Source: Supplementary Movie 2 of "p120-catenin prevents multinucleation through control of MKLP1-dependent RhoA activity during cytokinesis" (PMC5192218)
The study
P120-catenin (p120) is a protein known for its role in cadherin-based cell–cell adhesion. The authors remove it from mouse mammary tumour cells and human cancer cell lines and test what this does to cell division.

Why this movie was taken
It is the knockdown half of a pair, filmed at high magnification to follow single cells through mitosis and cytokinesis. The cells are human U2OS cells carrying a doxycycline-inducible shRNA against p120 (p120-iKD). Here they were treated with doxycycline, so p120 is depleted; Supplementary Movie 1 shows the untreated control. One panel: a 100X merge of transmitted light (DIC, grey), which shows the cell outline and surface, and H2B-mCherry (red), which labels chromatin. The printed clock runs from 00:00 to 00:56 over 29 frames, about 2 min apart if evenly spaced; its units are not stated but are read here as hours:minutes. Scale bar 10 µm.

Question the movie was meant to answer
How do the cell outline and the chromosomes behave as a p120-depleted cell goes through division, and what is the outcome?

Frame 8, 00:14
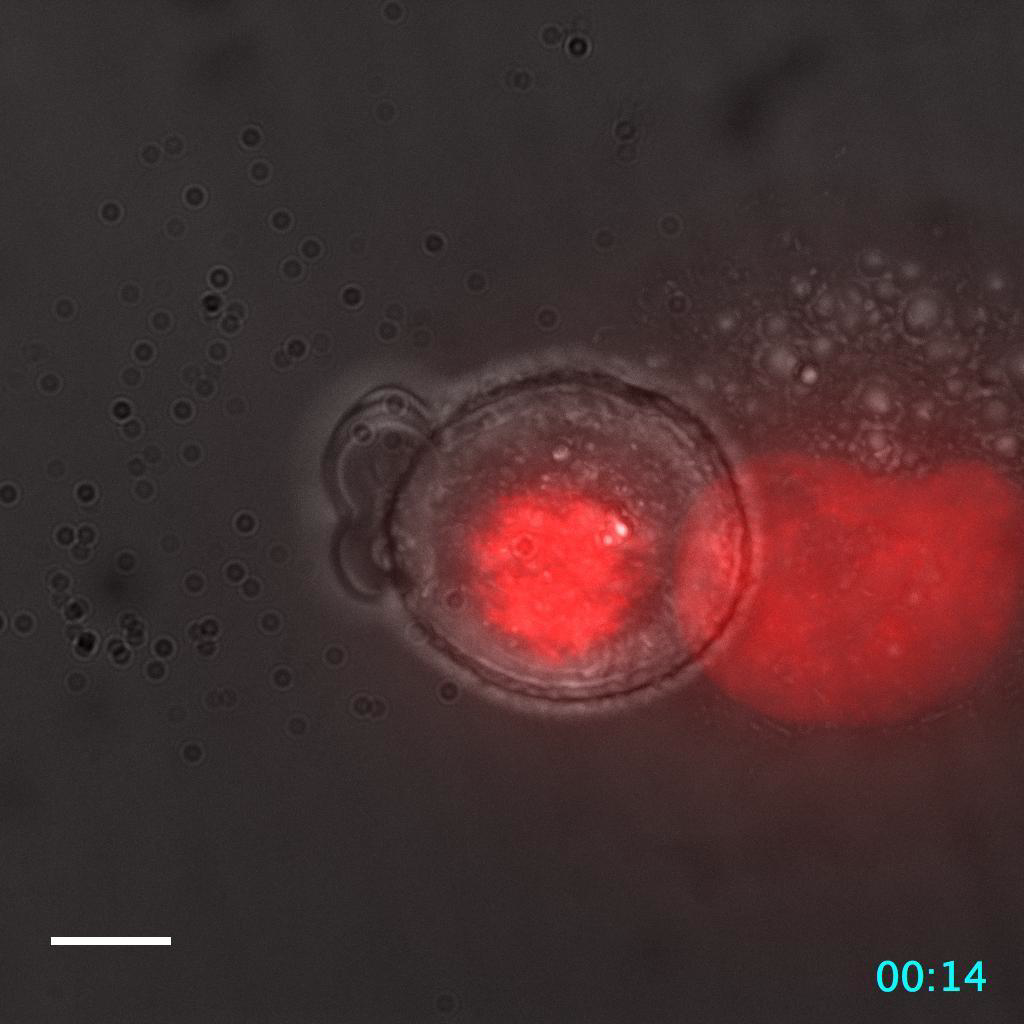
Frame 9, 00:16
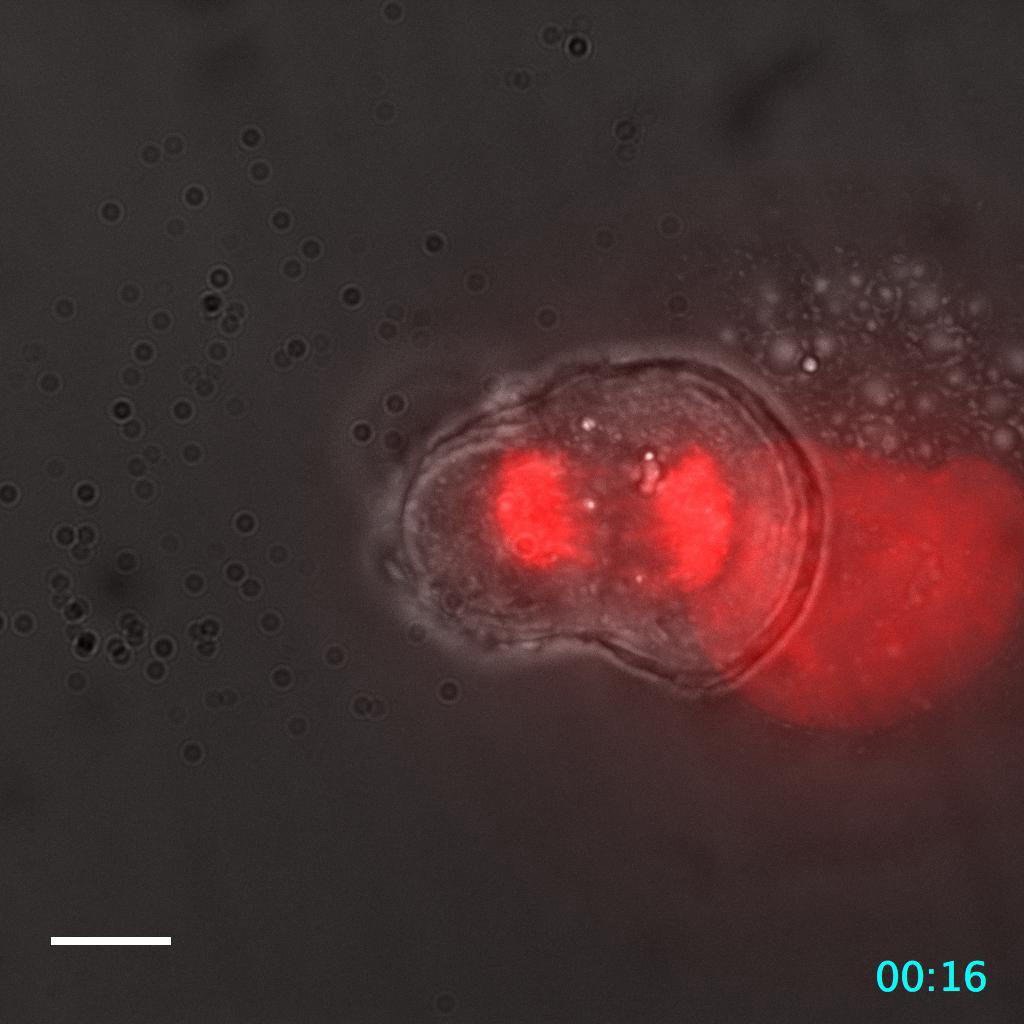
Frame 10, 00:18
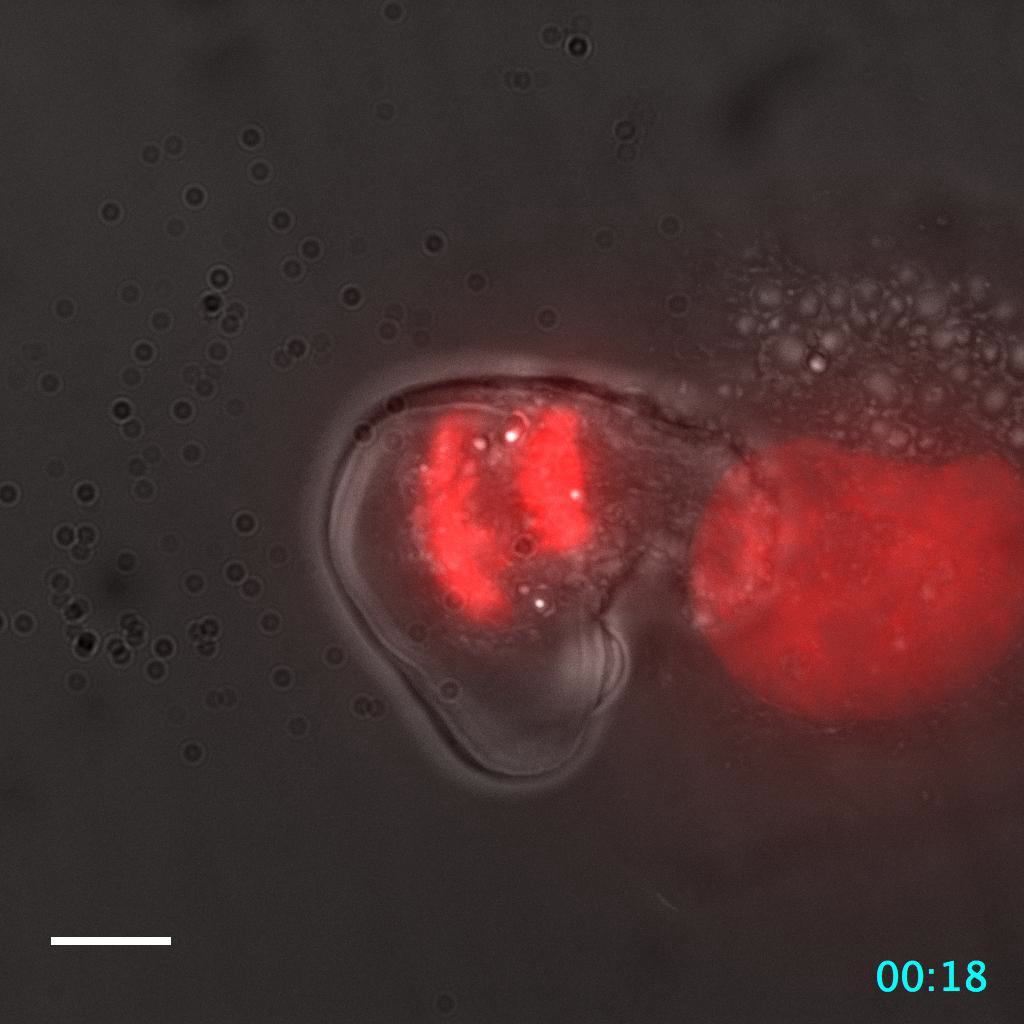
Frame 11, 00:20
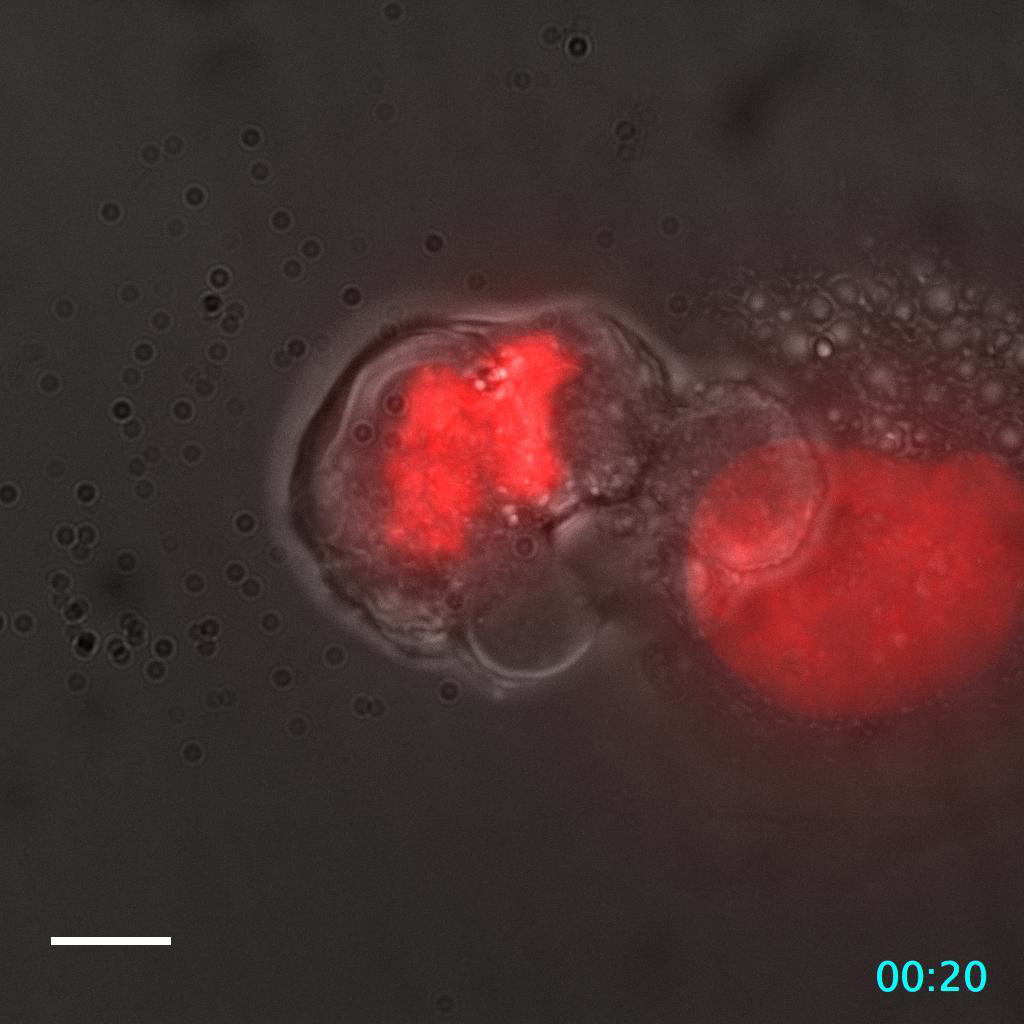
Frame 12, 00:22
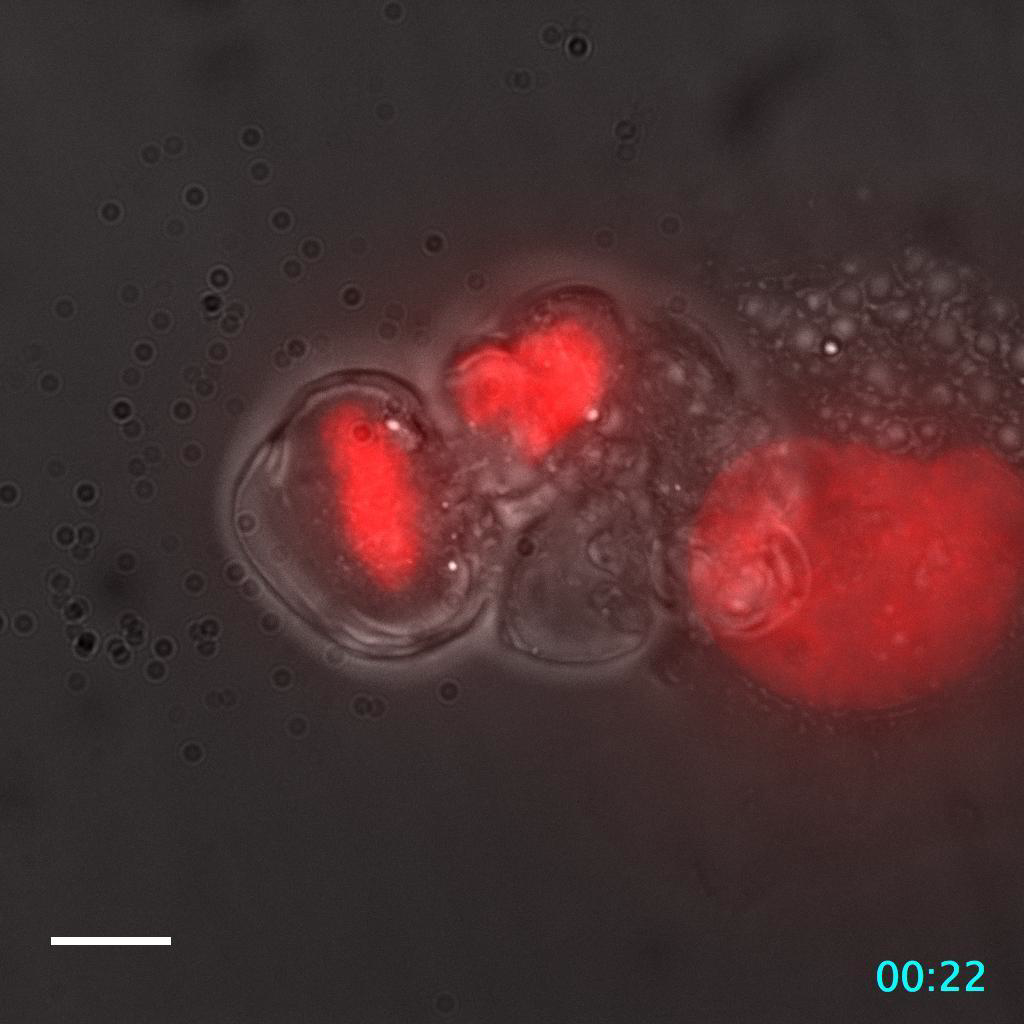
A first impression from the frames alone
The poles swap swelling at every sampled time point, like a see-saw oscillator starting at anaphase. Seen: the neighbour-free pole blebs at 00:14. The neighbour-side half swells at 00:16 and the free half balloons at 00:18. By 00:20 the free lobe has collapsed and the neighbour-side stub inflates again. The smooth outline up to 00:12 gives a sharp onset, close to sister separation. Established: contractile poles coupled through an open equator can oscillate when polar actomyosin is too strong, and cycle time depends on cortical turnover. Inference: p120 loss may move the cortex across a threshold that exists only after anaphase onset. Reversal at every 2 min frame puts the apparent cycle of about 4 min at the sampling limit, so the true cycle may be faster.

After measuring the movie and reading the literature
Dividing cell's ends swell in turn, already reported
In this cell lacking p120 the two ends trade swelling once as division begins, not at every frame; one of two other p120-depleted movies shows a clearer alternation, and the source paper already reports the oscillations and pictures the alternation.

What could not be tested comes first: no movie is faster than 2 min, none measures volume or myosin, and no inhibitor or p120 rescue is filmed. Period, phase, volume exchange and cause are therefore open.

When this p120-depleted cell enters anaphase its two halves trade size, but less regularly than the first reader wrote. The free pole first blebs while chromatin is still one mass (frame 8). Then the neighbour-side half is swollen (9), and next the free half balloons while the neighbour side is a thin stub (10). Hand-traced outlines give the free half 0.50, 0.31, 0.58, 0.56 and 0.54 of the area in frames 8-12: one swing and one reversal. The claimed further swap at frame 11 is a local bleb. Total projected area grows by about 60%, so volume exchange is not shown.

Movie 6, another depleted cell, shows a better alternation. The narrow pole goes bottom, top, bottom, top over frames 5-8, and the lower half holds 0.43, 0.65, 0.51 and 0.68 of the area. Brightest actin lies in the constricted pole in 3 of these 4 frames; frame 8 fails. Afterwards the alternation is not clear. Thus 2 of 3 depleted movies show at least one reversal and 1 of 3 an alternation; Movie 4 is too slow to test. Neither of the 2 testable controls shows poles swapping width by eye.

Several measurements speak against a strong reading. Splitting Movie 6 by nearest chromatid mass shows no see-saw. Control Movie 5 also drifts in half share, from 0.42 to 0.22 and back to 0.36, and chromatin centroids reverse by about 4 um in both controls. The case rests on visible pole width, in two cells.

The likely explanation is misplaced polar contraction pushing cytoplasm through an open equator. That is inferred. A true 4 min oscillator is not shown, and the clock is uncertain: Supplementary Fig. 3D appears to label consecutive Movie 6 frames 4 min apart where the movie says 2.

The paper already states that membrane oscillations start at anaphase onset and suggest abnormal actomyosin contraction, shows this cell in Fig. 3d, and pictures the alternating actin poles in Supplementary Fig. 3D. Anillin loss is known to cause cortical oscillation and furrow regression, and pressure imbalance between halves is an established account. What is left is a small measurement of a reported phenotype; the proposed post-anaphase threshold is untested.

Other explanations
1) Independent large blebs: for, many local and equatorial blebs in main frames 8 and 11-14, and no swap at frame 11; against, whole-half narrowing in main frames 9-10 and Movie 6 frames 5-8. About 0.25 as sole cause; likely contributes. 2) Translation, rolling, flattening or focus: for, traced area rises by about 60%, and controls show drift of share and centroid reversals of 4 um; against, the poles change calibre and neighbour nuclei stay put by eye. About 0.15 as main cause. 3) Adhesion to the neighbour could bias which pole swells first; Movie 6 has no overlapping neighbour yet alternates. Untested. 4) The 4 min period is an alias of faster motion: cannot be excluded at one sample per half-cycle.

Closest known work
Nearest: PMC5192218, the source (opened in passages): same cell, same onset, same oscillation claim; left as new is only a half-area measurement in 2 cells. PMC3325936 (opened in passages): states that anillin depletion in human and Drosophila cells causes cortical oscillations from lateral ring instability and then furrow regression, and uses blebbistatin to inhibit oscillation; same kind of phenotype, different protein, though the source paper reports anillin binds p120. PMC8065111 (opened in passages): states, citing Sedzinski 2011, that unequal pressure between halves destabilises the furrow and polar blebs relieve it; DIAPH1 depletion increases blebbing in anaphase; related mechanism, different perturbation. Sedzinski 2011 itself was not found and not read.

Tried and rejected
Splitting Movies 5 and 6 by nearest chromatid mass: showed no see-saw (Movie 6 shares in frames 5-8: 0.47, 0.46, 0.46, 0.49); judged insensitive because chromatids are carried with the cytoplasm, but it is a result against. Fixed-line share in control Movie 5 drifted 0.42 to 0.22 to 0.36, so it is sensitive to translation. Chromatin centroid as sole proof: rejected, as both controls show reversals. Half areas were not measured in control Movie 1 (judged by eye only). Movie 4 FRET: one apparent change of side at 03:40-03:45, not measured. The claim of a swap at every frame: rejected.

